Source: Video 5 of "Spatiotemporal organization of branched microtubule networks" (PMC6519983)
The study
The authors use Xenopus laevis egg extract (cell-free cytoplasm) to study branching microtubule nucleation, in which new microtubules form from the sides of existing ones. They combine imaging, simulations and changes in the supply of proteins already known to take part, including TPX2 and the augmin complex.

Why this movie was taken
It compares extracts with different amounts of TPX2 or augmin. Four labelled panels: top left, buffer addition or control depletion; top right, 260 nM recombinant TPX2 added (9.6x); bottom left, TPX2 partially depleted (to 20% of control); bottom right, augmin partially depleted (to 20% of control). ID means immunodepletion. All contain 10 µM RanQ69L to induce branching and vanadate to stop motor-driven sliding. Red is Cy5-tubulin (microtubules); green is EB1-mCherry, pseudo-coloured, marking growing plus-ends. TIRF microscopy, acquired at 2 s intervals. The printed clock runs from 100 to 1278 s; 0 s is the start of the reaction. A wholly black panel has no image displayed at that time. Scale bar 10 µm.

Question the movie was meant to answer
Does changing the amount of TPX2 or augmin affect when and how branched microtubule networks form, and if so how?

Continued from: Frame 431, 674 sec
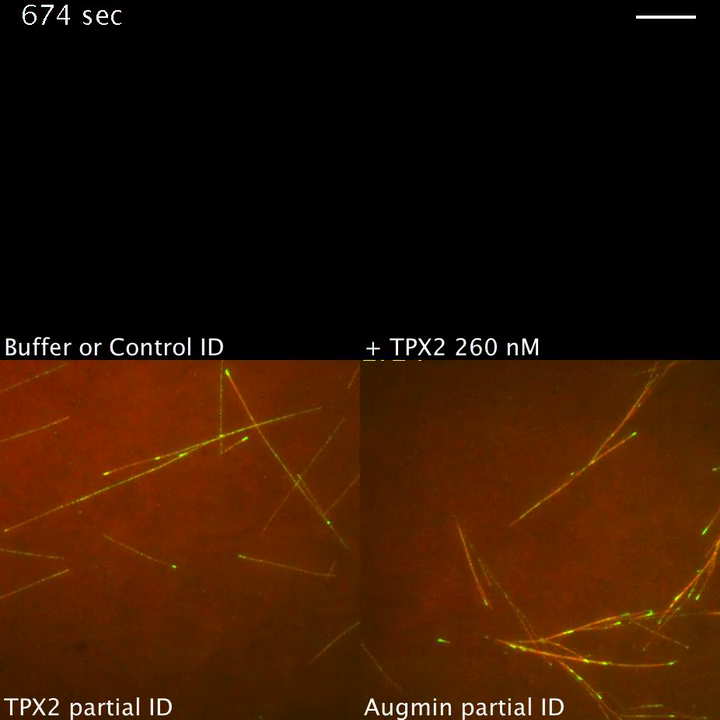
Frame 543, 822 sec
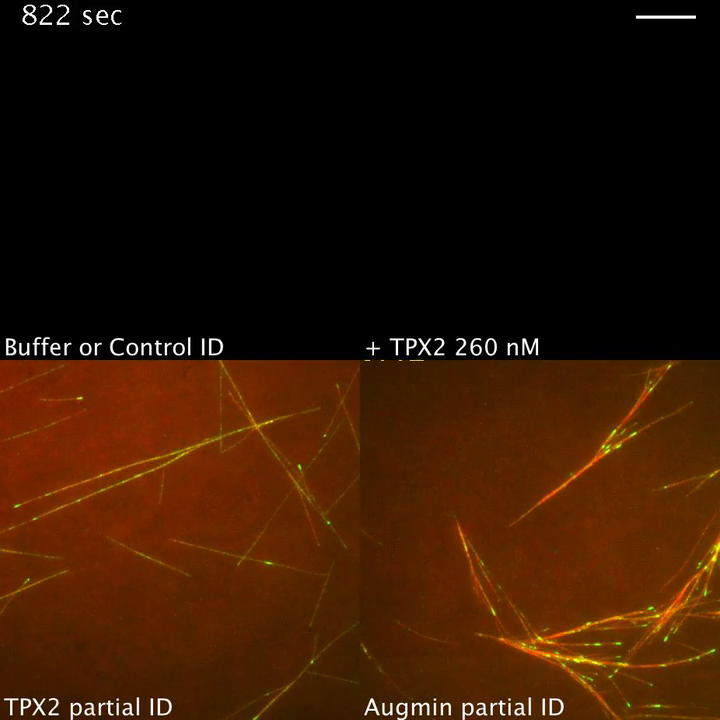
The augmin-depleted extract has now entered self-multiplying growth, which the TPX2-depleted one has not. On its upper filament, a group of EB1 comets sets out from the old rear lattice at about 695–725 s and runs toward and past the fork, leaving a brighter tubulin bundle behind and a cluster of comets among new shallow arms. This fits several daughters growing with their mother's polarity. The longest founder, already carrying its earlier daughters, gains new EB1 near its rear by 698 s and becomes a narrow fan, while the lower networks fill with comets. Residual augmin is therefore enough for amplification, but minutes later than control.

With TPX2 reduced, the candidate daughter grows about 15 µm (roughly 6 µm/min), several new microtubules appear, and one isolated filament extends about 12 µm. A shallow extra arm on the long steep filament that crosses the pair, and an EB1 spot partway along another, may be daughters, but overlap remains possible. Long lattice stays mostly bare, so scarce TPX2 probably limits the supply of branching sites, whereas scarce augmin slows their use.

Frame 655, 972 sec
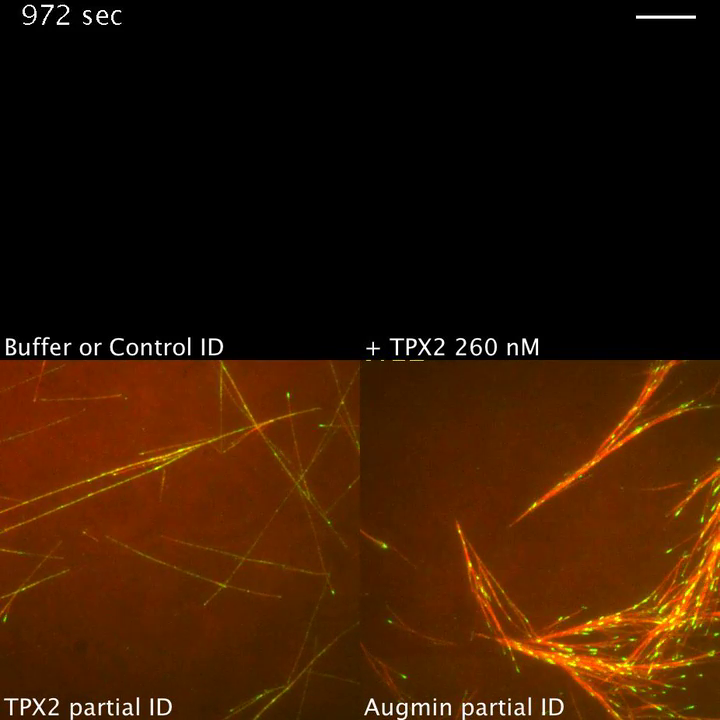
The augmin-depleted extract is now multiplying branches strongly, while the TPX2-depleted extract is only beginning to build up daughters on its oldest candidate branch system. With augmin reduced, fresh EB1 comets start within a few micrometres of the upper network's vertex from about 845 s and run toward the fork, and by about 948 s they crowd the whole rear lattice. The bundle thickens there while the vertex stays put, which fits daughters starting on old lattice and following the mother's polarity. The longest founder's fan gains several arms and the lower networks become crowded with comets, so each new microtubule probably lets scarce augmin find more sites.

With TPX2 reduced, several EB1 spots and a short shallow arm now mark the long pair, pointing the same way as its earlier tips, so these are probably daughters. Elsewhere, an isolated filament grows about 15 µm (6 µm/min) without branching. The comet seen earlier partway along another filament grew away opposite to the filament it overlapped, so it was probably not that filament's daughter. Low TPX2 thus still limits branching more than growth.

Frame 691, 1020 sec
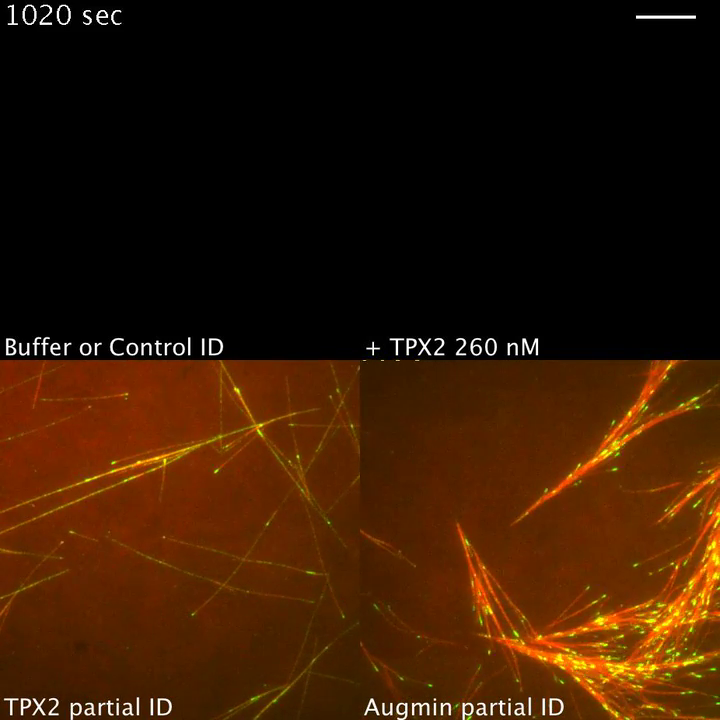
The augmin-depleted extract keeps adding daughters faster than it expands its networks, while the TPX2-depleted extract adds a few daughters to one branch system and otherwise mainly lengthens what it has. With augmin reduced, EB1 comets fill the upper network's bundle and spread along both arms, and the longest founder's bundle brightens, while both vertices stay put. Outer tips gain about 6 µm (roughly 7 µm/min) as arms from neighbouring networks grow into the space between them. Residual augmin probably acts repeatedly as new lattice provides more sites.

With TPX2 reduced, an isolated plus-end advances about 5–6 µm, so elongation remains near 7 µm/min. The short arm on the long pair grows about 5 µm, led by EB1, away from the pair's rear and in the same direction as its earlier tips. Comets along the pair also all run that way, which supports same-polarity daughters on its older lattice. Another EB1-tipped filament extends from the crowded crossing at the pair's rear, where its origin is ambiguous. EB1 brightens on the steep filament crossing there, but branching on it remains unproven.

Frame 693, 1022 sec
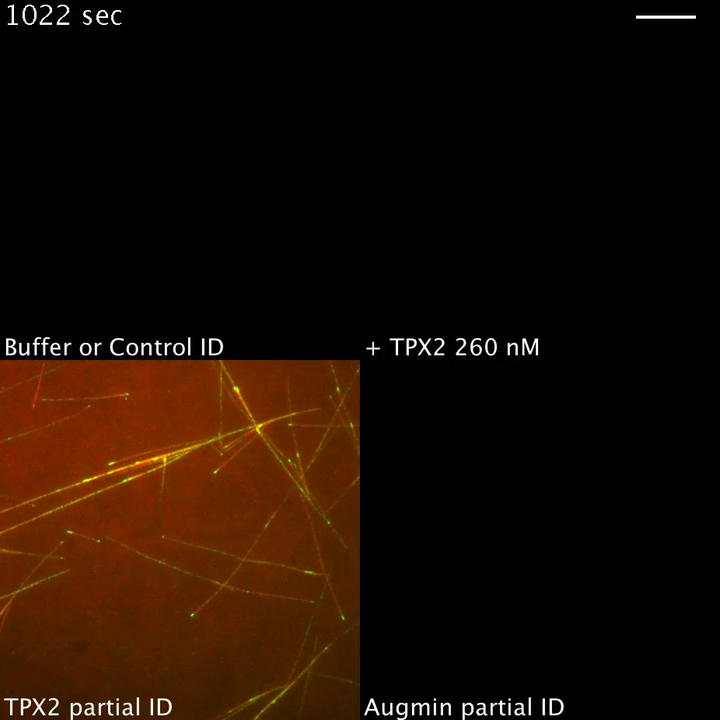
The augmin-depleted recording ends here: its crowded networks cannot depolymerise in one 2 s step, so the blank display is not disassembly. At its last view, 1020 s, augmin at about 20% had still produced several dense fans, each with one polarity, broadly like control at 670 s and added TPX2 at 442 s. Within these few fields, scarce augmin therefore delays amplification by minutes, and slows it, without abolishing it, probably because each branching event waits longer for γ-tubulin recruitment.

The TPX2-depleted extract, the only one still displayed, remains a scatter of long filaments, mostly bare apart from the comets and short arms on its long pair. Its EB1-tipped ends advance at most a few tenths of a micrometre, as expected for 2 s of growth, and no new side arm appears. EB1 looks sharper on several tips, but a single step cannot separate that from fluctuating binding or focus. Living plus-ends with so few daughters again point to branching, not elongation, as what scarce TPX2 limits.

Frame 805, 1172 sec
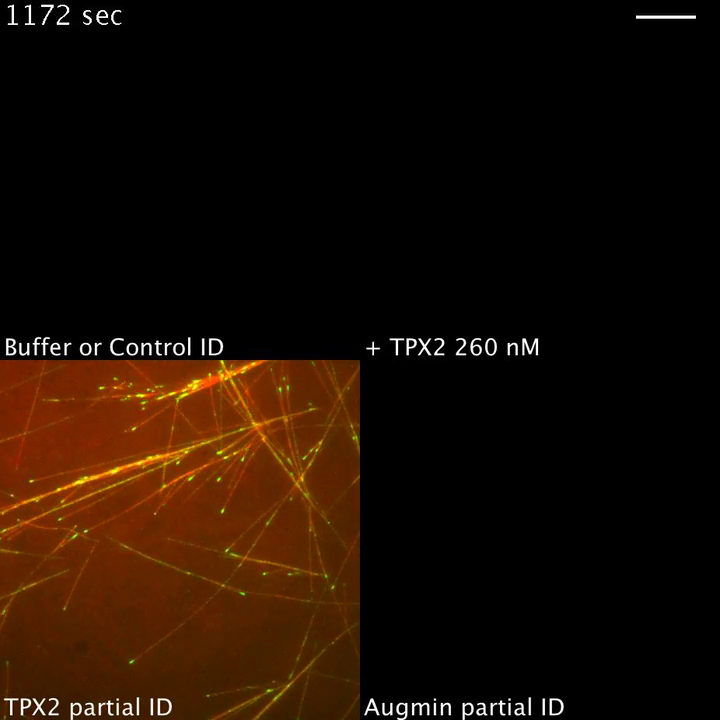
The TPX2-depleted extract has finally entered self-multiplying branching. EB1 comets multiply along the long pair, which becomes a bundle, and all run away from its rear. By 1098–1172 s shallow, EB1-tipped arms also spray out from the crowded crossing near that rear, and they grow broadly the same way as the pair's earlier tips. The whole system therefore looks like one polar fan forming from its oldest region, although several filaments cross there, so each arm's mother is uncertain.

A bright bundle slid into view at the upper edge between about 1030 and 1042 s, too fast for growth alone, so it probably entered the TIRF field. It then became a dense fan, its tips advancing about 6–7 µm/min. A lone plus-end elsewhere grows about 13 µm (5 µm/min), unbranched, so the surge comes from more nucleation, not faster elongation.

Residual TPX2 thus delays rather than abolishes amplification, here longer than residual augmin does. Probably enough TPX2 slowly collects on long-lived lattice.

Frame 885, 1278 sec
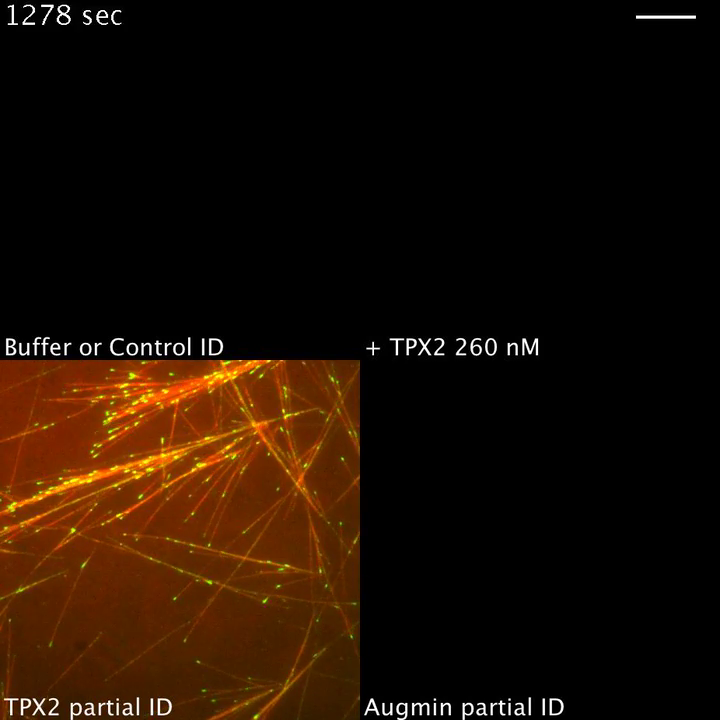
The TPX2-depleted extract now multiplies branches strongly. Between 1172 and 1278 s, EB1 comets nearly double in the upper fan and crowd along the long bundle, which thickens. The upper fan's farthest arms reach little farther, so the new comets mostly report daughters on existing lattice. Near the crossing, arms multiply with one shared direction, and a sparse lower network becomes a small fan. A lone microtubule, whose own tip advances only about 6 µm (3–4 µm/min), also branches: from about 1198 s an EB1 comet runs along its lattice toward its tip, and by 1252–1278 s it leads a separate arm at a shallow angle.

Residual TPX2 therefore eventually supports self-amplification, probably because growing lattice provides more places for scarce TPX2 to bind and augmin then to recruit γ-tubulin. Across these fields, added TPX2 speeds branching, while either depletion delays it, TPX2 loss longest. Similar polar fans in the end favour changed timing and rate over changed architecture, though founders are few and some arose outside the field.

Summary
RanQ69L-activated extract builds polar, fan-shaped networks by autocatalysis: founding microtubules form without a mother, then daughters grow from their sides at shallow angles with the mother's polarity, and each daughter adds lattice for more. From other work, TPX2 and augmin together place γ-tubulin on the mother. EB1 comets count the growing plus-ends.

With added TPX2, one founder was visible at 100 s. A probable daughter set out from its rear by 106–110 s; it was branched by 166 s and a dense fan by 340 s. Control founders launched probable daughters at 262–285 s, had clear arms by 442 s and dense fans by 594–670 s. With augmin reduced, bare founders elongated past 340 s, probable daughters began at about 380–452 s, sparse branching was clear by 594 s and dense fans filled by 972–1020 s. With TPX2 reduced, probable first daughters ran along one settled filament from about 426 s, but most filaments stayed bare until about 1020 s; comets and arms multiplied by 1172–1278 s. In every condition founders formed and plus-ends grew, so what differed most was nucleation on existing lattice.

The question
Yes: supply changes when branching begins and how fast networks fill. Added TPX2 speeds it (188 s, against unbranched control). Losing most of either factor delays it (444 and 594 s), TPX2 longest to dense networks (972 s: augmin-depleted fans dense, TPX2-depleted filaments sparse). Visible comets doubled in roughly 55–60 s with added TPX2 (340–442 s) and 75 s in control (442–670 s), but in 170–230 s with augmin reduced (670–1020 s) and 150–190 s with TPX2 reduced (1020–1278 s). Neither partial depletion abolishes branching (1020 and 1278 s), and each founder still makes a polar fan.

The movie answers timing fairly clearly but mechanism and rate only partly. It has one field per condition, few founders, some entering from outside, staggered display windows and one panel standing for both control types; crowded comets are undercounted. In another study, nucleation rose steeply between 25 and 100 nM TPX2 [PMC6959270], so a fivefold cut plausibly bites. This movie does not show TPX2, augmin or γ-tubulin binding. That TPX2 limits sites and augmin their use is inference here, though solution-exchange Video 6 of the same study fits it: lattice formed with TPX2 but no augmin branches when augmin arrives without TPX2, while the reverse order stays almost bare.

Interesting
1. Early daughters often started on the founder's oldest, rear lattice (added TPX2, 106–110 s; control, 262–285 s; augmin-depleted, 452 and 695 s). Older lattice may have had longer to collect branching factors; in Video 8 of the same study, labelled TPX2 marks older lattice and spares newly grown tips. Fairly sure of the pattern, though parallel daughters overlap. Test: image labelled augmin too, and map each daughter's origin against local TPX2 and lattice age.

2. Tips advanced 10–14 µm/min early with augmin reduced but about 7 µm/min by 1020 s. With TPX2 reduced, one followed tip slowed from about 5 to 3–4 µm/min late. Growing polymer may use up tubulin, or extract may age. Low confidence: few tips were measured. Test: track many comets, add tubulin late, and compare extract aged without polymer.

3. Founders kept appearing when TPX2 was scarce, giving many separate, crossing filaments by 972 s. Founding may depend less on TPX2 than branching does, so scarcity could favour scattered arrays over fans. Low to moderate confidence, because some filaments settled or grew in from outside. Test: count founders per area over time across TPX2 doses, with and without γ-tubulin inhibition.

